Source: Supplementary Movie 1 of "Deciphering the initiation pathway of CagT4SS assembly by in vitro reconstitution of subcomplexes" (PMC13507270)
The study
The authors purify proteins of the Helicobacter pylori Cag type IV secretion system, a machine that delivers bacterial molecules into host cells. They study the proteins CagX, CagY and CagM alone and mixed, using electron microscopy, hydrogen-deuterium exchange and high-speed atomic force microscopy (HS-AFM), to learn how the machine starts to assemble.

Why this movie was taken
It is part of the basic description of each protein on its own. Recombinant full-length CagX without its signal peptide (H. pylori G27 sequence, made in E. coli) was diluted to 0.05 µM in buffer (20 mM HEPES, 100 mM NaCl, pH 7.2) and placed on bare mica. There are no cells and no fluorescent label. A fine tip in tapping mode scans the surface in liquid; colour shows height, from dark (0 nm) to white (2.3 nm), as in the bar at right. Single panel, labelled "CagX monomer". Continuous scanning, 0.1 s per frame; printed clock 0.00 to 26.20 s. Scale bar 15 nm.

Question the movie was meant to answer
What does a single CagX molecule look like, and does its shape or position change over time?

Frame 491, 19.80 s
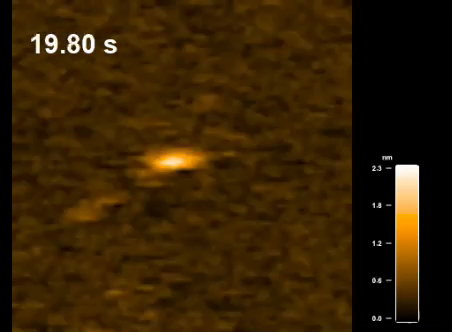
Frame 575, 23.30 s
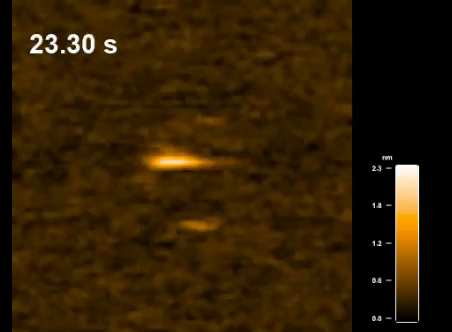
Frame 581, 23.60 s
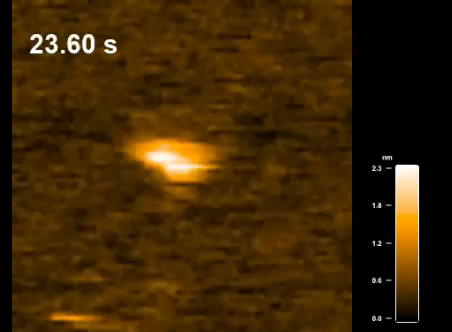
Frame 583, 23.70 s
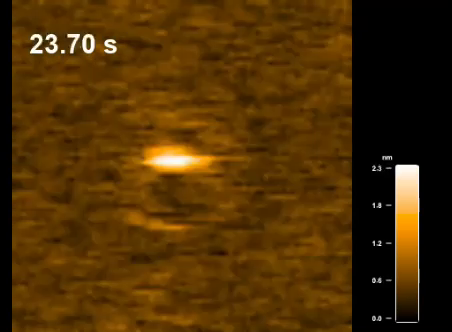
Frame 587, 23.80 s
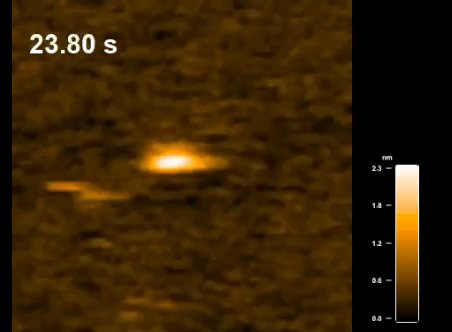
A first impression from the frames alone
CagX may have a third mobile element between anchor and outer lobe. Seen: at 22.30 s two compact patches accompany the anchor, one about 6 nm and one about 14 nm out and roughly 9 nm apart, with no neighbour in view. The notes also record two patches at 22.20 s, so this is two successive images. Other images show two separate patches: 9.30 s (both about 14-15 nm out, on different flanks), 25.40 s and 25.90 s (one near, one far). Known: CagX has an H. pylori-specific 130-residue insertion and a linker, both unresolved by cryo-EM. Inference: the near patch could be a compact part of the insertion or another segment, making CagX anchor, bead and outer lobe. The notes read these patches mainly as one lobe traced twice. That needs a jump within a small fraction of a 0.1 s image, and needs it again in the next image.

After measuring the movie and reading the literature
Two spots are probably one lobe scanned twice
In 32 of 229 images of a single CagX molecule two or more small spots appear beside the fixed one, and their low rate, with only 1 of 514 scan rows showing two at once, fits a single moving domain caught twice by the scan better than a third, always-visible part of the protein.

CagX is described as two folded ends joined by a linker: a large part held on the mica and a smaller outer lobe. The first reader saw two small patches beside the anchor and proposed a third mobile piece, perhaps the H. pylori-specific insertion.

What could not be tested comes first: there is no CagX without the insertion, no raw trace and retrace, no faster scan, and I did not simulate a rarely visible bead. The cause of any one image is therefore inferred.

The patches are real at 22.30 s: 6.4 and 14.7 nm from the anchor, 1.03 and 0.62 nm high over a background spread of 0.065 nm. The layout does not repeat well. At 22.20 s the patches all lie 9-10 nm out; at 25.90 s another object is at the field edge; the second patches at 9.30 and 25.40 s are faint.

Outside the main neighbour episode, 32 of 229 images (14%) have two or more patches. Each image is built line by line over 0.1 s, and within an image the lobe shifts about 1.2 nm between sampled rows. The 22.30 s patches were scanned about 18 ms apart. A one-lobe simulation gives 14-29% doubles; two always-visible pieces give about half. Two patches shared a scan row in 1 of 514 rows; for an independent second object about ten such images were expected. Patches in doubles are shorter than single ones. CagY (88 of 327 images) and CagM (11 of 44) show doubles too, so the CagX insertion is not required for the appearance.

Several measurements fit less well. No one time constant matches both motion and doubling. Empty images are commoner than simulated (26% v 10-21%). At 0.06 s a two-piece chain follows the motion curve no worse than one lobe. Superposed objects also shorten patches somewhat (2.38 rows v 2.05 seen). Coincident rows rise to 6 of 848 at a low threshold. The control with a real neighbour found coincidences in only 1 of 34 images in the same zone and 5 of 34 in a wider one. An in-line bead would rarely share a row with the lobe, so the row count tests it poorly; the low rate of doubles and lack of fixed radii are the evidence there.

The predicted insertion is a two-helix hairpin on the anchored domain, away from the linker. The paper reports two domains and one broad distance peak and, where I read, does not discuss double patches. That raster imaging can duplicate part of a moving molecule is published. The likeliest reading is that known effect, in one molecule; it matters for end-to-end distances, since some images offer two candidates.

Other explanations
A. Third mobile element (insertion or bead on the linker), about 5%. For: 22.30 s, and less clearly 25.40 s, look like near bead plus far lobe; the chain model's motion curve is not excluded. Against: 32/229 doubles v 49-57% for an always-visible second element; positions do not carry over between 22.20 and 22.30 s; no two fixed radii. The same-row test is weak against an in-line bead: about 0.1 coincident images per two-patch image, so about 3 expected v 1 seen (inference). The predicted insertion is a hairpin on the anchored PRC side, away from the linker; this is a prediction, and its place on mica is unknown. A rarely visible bead was not simulated.

B. A second molecule or fragment visiting briefly, about 11%. Neighbours do visit, and an unrelated object is at the edge at 25.80 and 25.90 s. The rate of doubles rises through the movie (9, 14, 18%). Against, as the main source: same-row count.

C. Linker or long helix seen as part of a chain, about 2%. At 24.50 s a continuous curved track leaves the anchor, equally a swept lobe.

D. Noise: not the 22.30 s pair (0.62-1.03 nm v 0.065 nm background); possible for the faint second patches at 9.30 and 25.40 s.

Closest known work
Nearest: PMC7592071 (opened). Kubo et al. state that images taken while the molecule moves 'could miss or duplicate a part of molecule', at about 100 ms per frame. Same effect; differs in protein and aim. Left as new: only a count of it in one CagX molecule.

PMC9776203 (opened): review of disordered and dumbbell proteins by HS-AFM; disordered regions move fast on mica and pixels in an image are taken at different times. Same type of protein, no CagX in the passages read.

PMC13507270 (source, opened): two-domain CagX; doubling not discussed.

PMC13417560 (opened): CagX insertion (131-260) deleted in H. pylori; AlphaFold and crosslinks support two helices near the periplasmic-ring domain. No single-molecule imaging in the passages read.

PMC7511236, PMC6620104 (abstracts only): Cag core complex by cryo-EM.

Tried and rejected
- Two preferred radii: one broad distribution.
- Persistence of two-patch images: 7 v 4.3 expected, p = 0.12, so not shown; a small effect is not excluded.
- Same-row pairs as a sign of two elements: 1/514 rows, with a modest positive control.
- Anchor jitter: sd 0.09 nm vertical, 0.29 nm horizontal, too small. A first centroid was off because the printed clock was picked as the anchor; discarded.
- Repeated video frames: removed; 22.20 and 22.30 s are different images.
- Rise in doubles through the movie, 9, 14, 18%: noted, cause untested.

